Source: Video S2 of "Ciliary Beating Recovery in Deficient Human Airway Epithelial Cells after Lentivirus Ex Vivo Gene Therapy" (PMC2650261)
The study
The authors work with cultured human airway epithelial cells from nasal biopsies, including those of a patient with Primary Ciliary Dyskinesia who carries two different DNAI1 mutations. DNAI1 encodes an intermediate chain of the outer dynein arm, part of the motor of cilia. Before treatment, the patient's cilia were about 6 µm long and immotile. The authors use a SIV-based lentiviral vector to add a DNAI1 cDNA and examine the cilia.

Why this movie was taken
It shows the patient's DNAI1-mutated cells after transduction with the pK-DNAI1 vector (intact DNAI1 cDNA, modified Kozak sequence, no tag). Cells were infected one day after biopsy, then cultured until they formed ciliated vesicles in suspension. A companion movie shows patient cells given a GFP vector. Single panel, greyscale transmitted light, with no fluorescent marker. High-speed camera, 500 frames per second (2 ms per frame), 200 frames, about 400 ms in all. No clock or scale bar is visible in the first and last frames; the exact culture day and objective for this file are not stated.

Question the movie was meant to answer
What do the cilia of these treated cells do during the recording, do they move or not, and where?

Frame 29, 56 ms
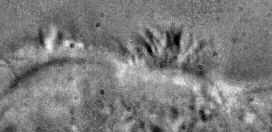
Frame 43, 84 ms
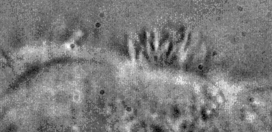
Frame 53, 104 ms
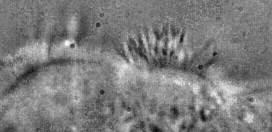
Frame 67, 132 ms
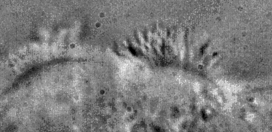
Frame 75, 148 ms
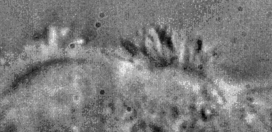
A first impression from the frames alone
Two neighbouring groups of cilia slip in phase, as if the further one beats faster. Turn times read in the notes are about 50, 161, 262 and 370 ms for the far prong and 82, 202 and 330 ms for the nearer one. The nearer prong therefore follows the far one by about 32, then 41, then 68 ms. A growing delay means different rates (periods of roughly 101-111 versus 120-128 ms), not a fixed metachronal lag. Inference: neighbouring cells, or cilia within one cell, may carry different doses of restored outer arms. This would be a functional readout of mosaic rescue without any label. Poor focus and possible swapping of cilia between turns keep confidence moderate to low.

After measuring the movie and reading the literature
Two adjacent cilia groups drift out of step
In one movie of gene-treated airway cells, one out-of-focus cilium or clump beat about every 107 ms in all three intervals seen while the one beside it beat about every 120-123 ms, so they drifted almost half a beat apart; why their rates differ was not tested.

What cannot be said comes first. The movie holds one pair of prongs and three to four beats, and no other treated movie exists. A lasting rate difference and its cause are therefore untested.

Before treatment this patient's cilia did not beat; here they do. The first reader suspected that two prongs of an out-of-focus bundle run at different rates. Within this record that holds. The tall prong further from the main tuft swings slowly forward and snaps back four times. Apex fits and a filter run over the whole record place its beats 100-112 ms apart in every row band. The near prong repeats every 117-128 ms on five markers, averaging 119-123 ms. All three far intervals are shorter than any near interval, and the near prong comes later at every step on five of five markers, by about 49 ms or 0.4 of a cycle in total. Those markers share the same far times, so they are one event seen five ways. A fixed metachronal lag cannot do this. The gap is present in both (overlapping) halves of the record; beat-to-beat jitter would need to be near 10 ms to give it even 4% of the time, though three intervals a side cannot pass a permutation test at p below 0.1. The GFP control shows no rhythm under the same code.

Several measurements go the other way. The base of the far site beats at about 125 ms, so a second structure overlaps the tall prong and separates from it by the third beat. The pooled far box has irregular phase, and the near right half gives 115.9 ms by demodulation. The reader's worry about mixed cilia was justified; the claim is kept only for the tall prong against the near prong.

The cause is open. The reader proposed unequal doses of restored outer arms. The paper reports incomplete transduction, variable arm counts and 'partially uncoordinated' beating, which it puts down to immotile cells among beating ones. Its kymograph crosses only the right tuft. Both rates lie in the control range of 7-11 Hz. Normal zebrafish tissue has neighbouring frequency patches, human airway cultures 'do not beat uniformly', and unlocked flagella drift in this way. Ordinary heterogeneity is the simpler account. What is left as new is one instance in rescued human cells.

The test is seconds-long recording of normal and treated vesicles in focus, then DNAI1 or DNAH5 staining of the same cells.

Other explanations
1) Mosaic dose of restored outer arms. For: transduction is incomplete (GFP cells are patchy in Fig. S2) and arm counts vary between axonemes. Against: no label in this movie, tagged protein not detected in cilia, both rates normal. Untested, not excluded; ~10%.
2) Constant metachronal lag at one rate. Against: lag grows on 5 of 5 markers and changes sign on 2; ~3%.
3) Different cilia seen at successive far turns. For: a ~125 ms structure shares the far site. Against: 4 of 4 passes have the same slow-forward, fast-back track and turning point. Identity of a blurred cilium cannot be proven; ~8%.
4) Beat-to-beat jitter at equal mean rates. Against: 3 of 3 far intervals shorter than all near ones, gap in both halves. For: only 3 intervals, permutation floor p = 0.1; ~8%.
5) Two depth layers overlapping in projection. Compatible with the main reading, but would remove 'neighbouring'; cannot be settled.
1 and 5 overlap with the main reading, so figures do not sum to 100.

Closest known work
Nearest: PMC9940908 (opened, passages): zebrafish nose and brain; frequency patches, only local synchrony, cilia of one cell at similar frequency. Same: nearby cilia at different rates in normal tissue. Differs: species, no gene rescue.
PMC2650261 (source, opened): 'partially uncoordinated' beating in mosaic vesicles; no differing rates or drift measured.
PMC4113993 (opened, passages): Volvox cell pairs; phase drifts linearly when far apart, slips at intermediate distance, locks when close. Differs: isolated cells, known distance.
PMC6467870 (opened, passages): human airway cultures 'do not beat uniformly'; no pairwise drift.
PMC10394421 (opened, passages): frequency maps within a field of airway culture; method paper.
PMC12633742 (opened, passages): Dnai1 mRNA rescue in mouse knockout cells, mean frequency only in passages read.
LEFT AS NEW: one instance, in DNAI1-rescued human cells, of two beating structures ~107 and ~120-123 ms apart per beat drifting side by side. Searches on dose, mosaic rescue and beat rate showed no title or opening reporting dose-graded rates.

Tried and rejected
Whole-movie ridge tracking jumped between prongs. Centroid maxima for far turns 3 and 4 were captured by the neighbouring prong; replaced by apex fits and line filter. Edge times at upper far positions mix forward and return passes. Pooled far demodulation mixes two rhythms but is reported. A check failed on syntax, rerun as a check.

